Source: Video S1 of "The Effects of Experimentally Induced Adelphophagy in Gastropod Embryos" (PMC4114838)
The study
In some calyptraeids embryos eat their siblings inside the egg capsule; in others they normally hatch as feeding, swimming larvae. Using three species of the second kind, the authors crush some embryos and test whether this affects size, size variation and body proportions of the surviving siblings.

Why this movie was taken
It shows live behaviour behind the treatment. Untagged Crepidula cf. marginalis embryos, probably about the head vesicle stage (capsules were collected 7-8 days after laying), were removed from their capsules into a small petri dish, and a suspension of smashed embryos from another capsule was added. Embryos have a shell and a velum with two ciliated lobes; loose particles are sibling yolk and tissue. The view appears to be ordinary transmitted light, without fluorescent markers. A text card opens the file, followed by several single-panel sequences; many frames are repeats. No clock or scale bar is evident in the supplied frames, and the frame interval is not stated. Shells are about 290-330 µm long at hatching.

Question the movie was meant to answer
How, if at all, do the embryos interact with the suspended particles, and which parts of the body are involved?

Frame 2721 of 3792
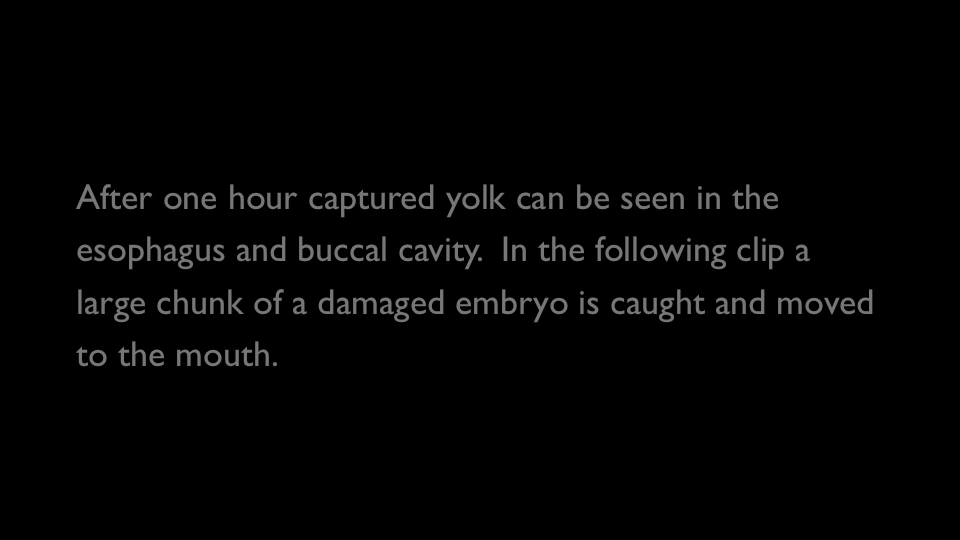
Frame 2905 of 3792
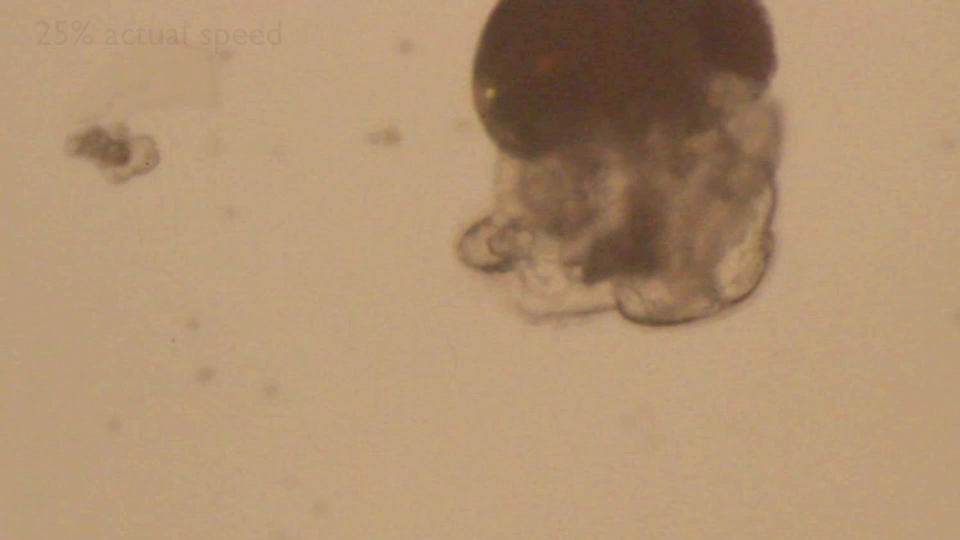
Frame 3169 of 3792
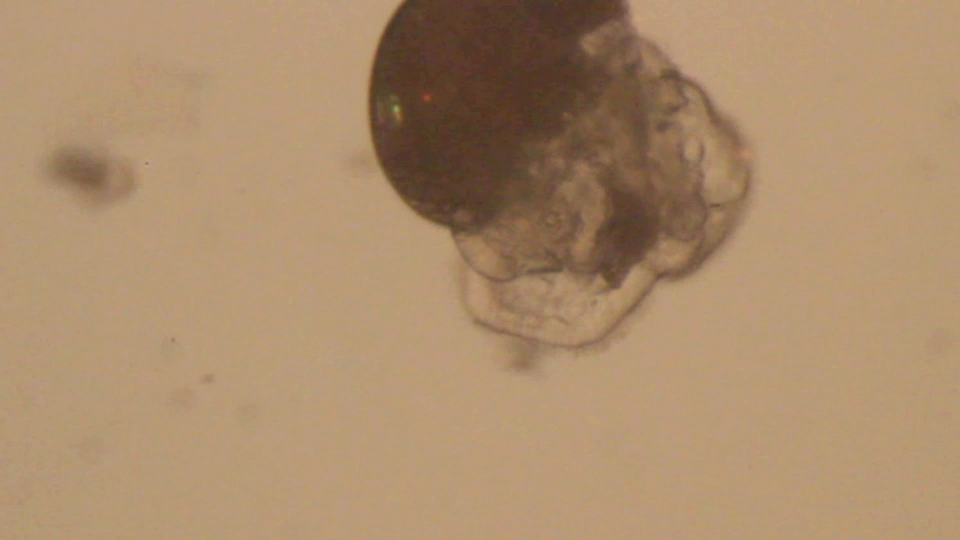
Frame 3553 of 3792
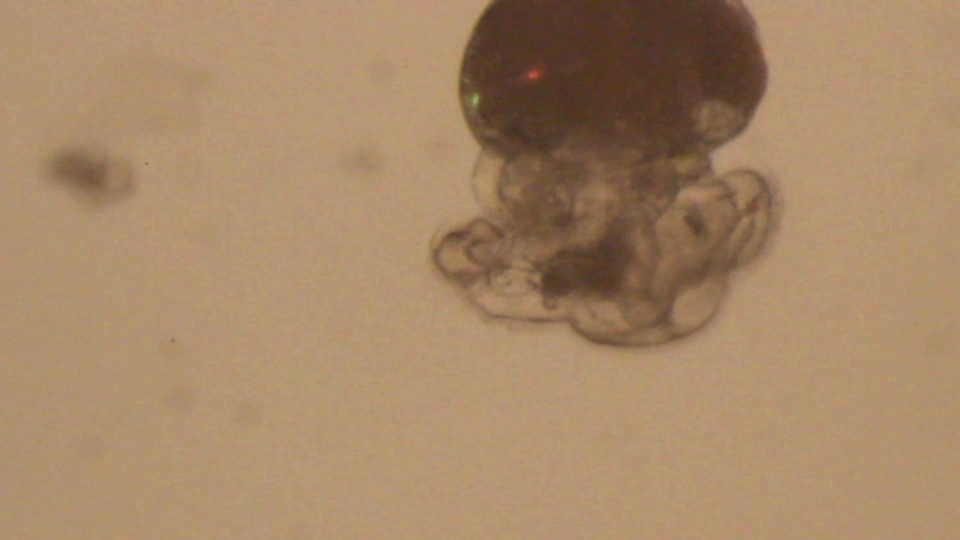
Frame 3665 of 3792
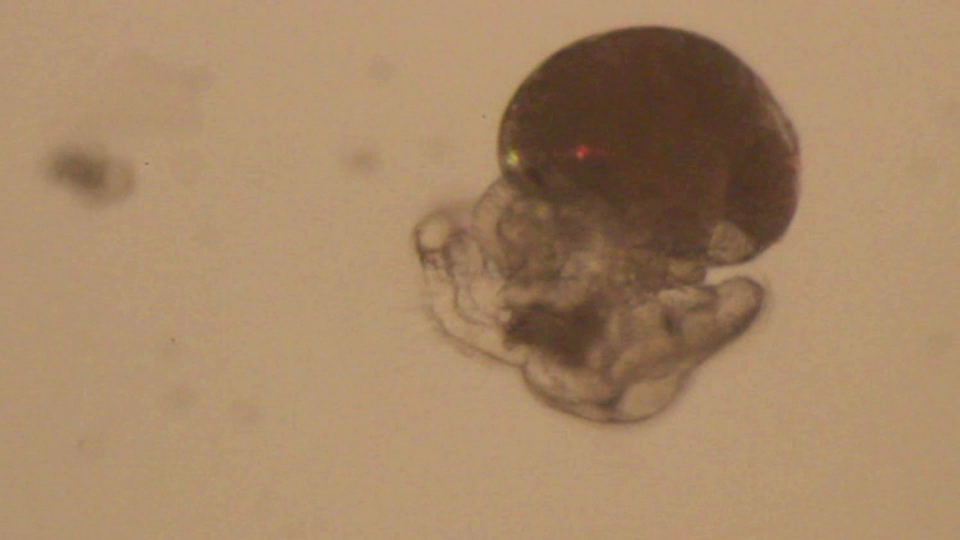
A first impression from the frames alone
The velar lobe folds at the point of contact with a large piece, then reopens empty. Frames show a chunk reaching the fringe (3159-3169), the margin hooking inward at that corner with a dark patch inside (3260-3361), a tight knob next to the mouth mass (3462-3563), then a clearer, longer lobe (3665). Small pieces were carried in without such folding. In other veligers velar capture is described mainly as ciliary. Here muscle may help bring in food too large for the food groove (inference). A defensive or rejection response to touch would start the same way.

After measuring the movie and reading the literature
Snail embryo curls its swimming lobe around food
In the one large-scrap capture filmed, the edge of a snail embryo's swimming lobe curled in around the scrap as it moved toward the mouth, an action the original authors already described as a 'twitch of the velum'.

The limits come first. Only one large scrap is captured in this film, and the tests of cause (graded beads, muscle relaxant, repeats) cannot be run on it. One available test came out partly against the finding: the same lobe is already knobbed at the start of the clip, 2906-2934, and unfurls with no large scrap in view. An earlier unseen capture, a spontaneous movement or body turning could explain that.

Within those limits, something real happens. The scrap sweeps in, passes the fringe of the nearer velar lobe and lodges on its outer margin at frame 3186. That margin hooks, the scrap shifts inward beside it, and by about 3340-3424 the lobe tip is a rounded knob with dark material next to the yolk packed at the mouth. Between 3158 and 3368 the rest of the animal fits one template at 0.96 or better, turning no more than 4 degrees, while the registered margin retreats about 35 px, roughly one scrap diameter. The fold is deformation, not turning.

Small pieces measured 13-15 px across against 35 px for the scrap. By eye, none of the five captioned small-piece captures shows a fold. The contrast is thus 1 of 1 against 0 of 5, but only every seventh frame was available and feeding time differs. It is not backed by a clean number: lobe-image correlation falls to 0.56 with the scrap, yet also to 0.81, 0.67 and 0.51 in three small-piece sequences without a visible fold. I dropped that measure.

'Reopens empty' is not shown. The embryo rotates and moves after about 3396, and a knob is still at the tip at 3634-3662. Entry of the scrap into the mouth could not be followed.

The best reading, for this event, is that the lobe bends and, with the cilia, brings a large piece toward the mouth. Muscle is inferred: velar muscles reach the margin in a nudibranch larva. A protective response to touch or a coincidental movement remains possible.

The authors already said this. Fig. 4 shows the matching sequence, and its legend credits food-groove cilia and 'a twitch of the velum' for a larger particle. Fig. 3 gives the small-particle counterpart. The video caption and the Discussion passage name cilia alone, which is why the idea looks new from the movie. Figs 1 and 2 add only the protocol and the clearing of yolk in capsules. Elsewhere, a relative that swallows siblings does so with an elastic mouth, not a velum. The finding is sound in outline, already published, and of low remaining interest.

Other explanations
1. Protective or rejection response to touch that incidentally carries the piece inward. About 13%. For: starts the same way; the mouth already holds a large mass. Against: no outward shedding seen to 3662; the authors read the piece as added to the yolk at the mouth.
2. Spontaneous lobe movement coinciding with contact. About 12%. For: knob at 2906-2934 without visible chunk; C. fornicata larvae vary velum extension and orientation. Against: the hook forms at the site and moment of contact after the lobe had been open at 3046-3172. An unseen capture before the clip began could also explain the earlier knob.
3. Whole-embryo rotation seen as folding. Rejected for 3158-3368, but it probably explains part of the later 'reopening' and part of the earlier unfurling.
4. Passive bending by the attached piece under ciliary pull. Cannot be separated from muscle with this film; it is a variant of the main explanation and is not scored apart.

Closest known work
PMC4114838 (source, opened) is the nearest: same event and same conclusion, cilia plus a velar twitch for a larger particle. Nothing is left as new except the pose-corrected measurement of this single fold and the earlier knob without a visible chunk.
PMC3867405 (opened, passages): Crepidula fornicata larvae vary velar extension and orientation; about swimming, not handling food.
PMC2822759 (opened, passages): nudibranch velar muscle branches and margin ring muscle; anatomy in another gastropod, no feeding.
PMC3689673 (opened, passages): Crepidula coquimbensis cannibals engulf siblings with an elastic mouth at a stage without a velum; a different organ.
PMC3751302 (not opened, search listing only): multi-stage feeding in the nemertean pilidium; distant animal.

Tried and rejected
Lobe-window correlation as a fold detector: looked clean in the first small-piece frames, but extended to all five captioned captures it fell to 0.81, 0.67 and 0.51 where no fold is seen, so it is no longer used as evidence. Left-margin position as a small-piece control: too noisy. Automatic lobe area: detector locked onto other dark structures. Median-background chunk detector: contaminated by the caption arrow, replaced by local half-depth. Full-resolution rotation registration returned no output, redone at lower resolution; rotation values after about 3530 hit the search limit and are not used. Absolute times not computed: frame rate is not given. Every 7th frame was available, so brief folds in the small-piece clips, above all the real-time ones, could be missed.

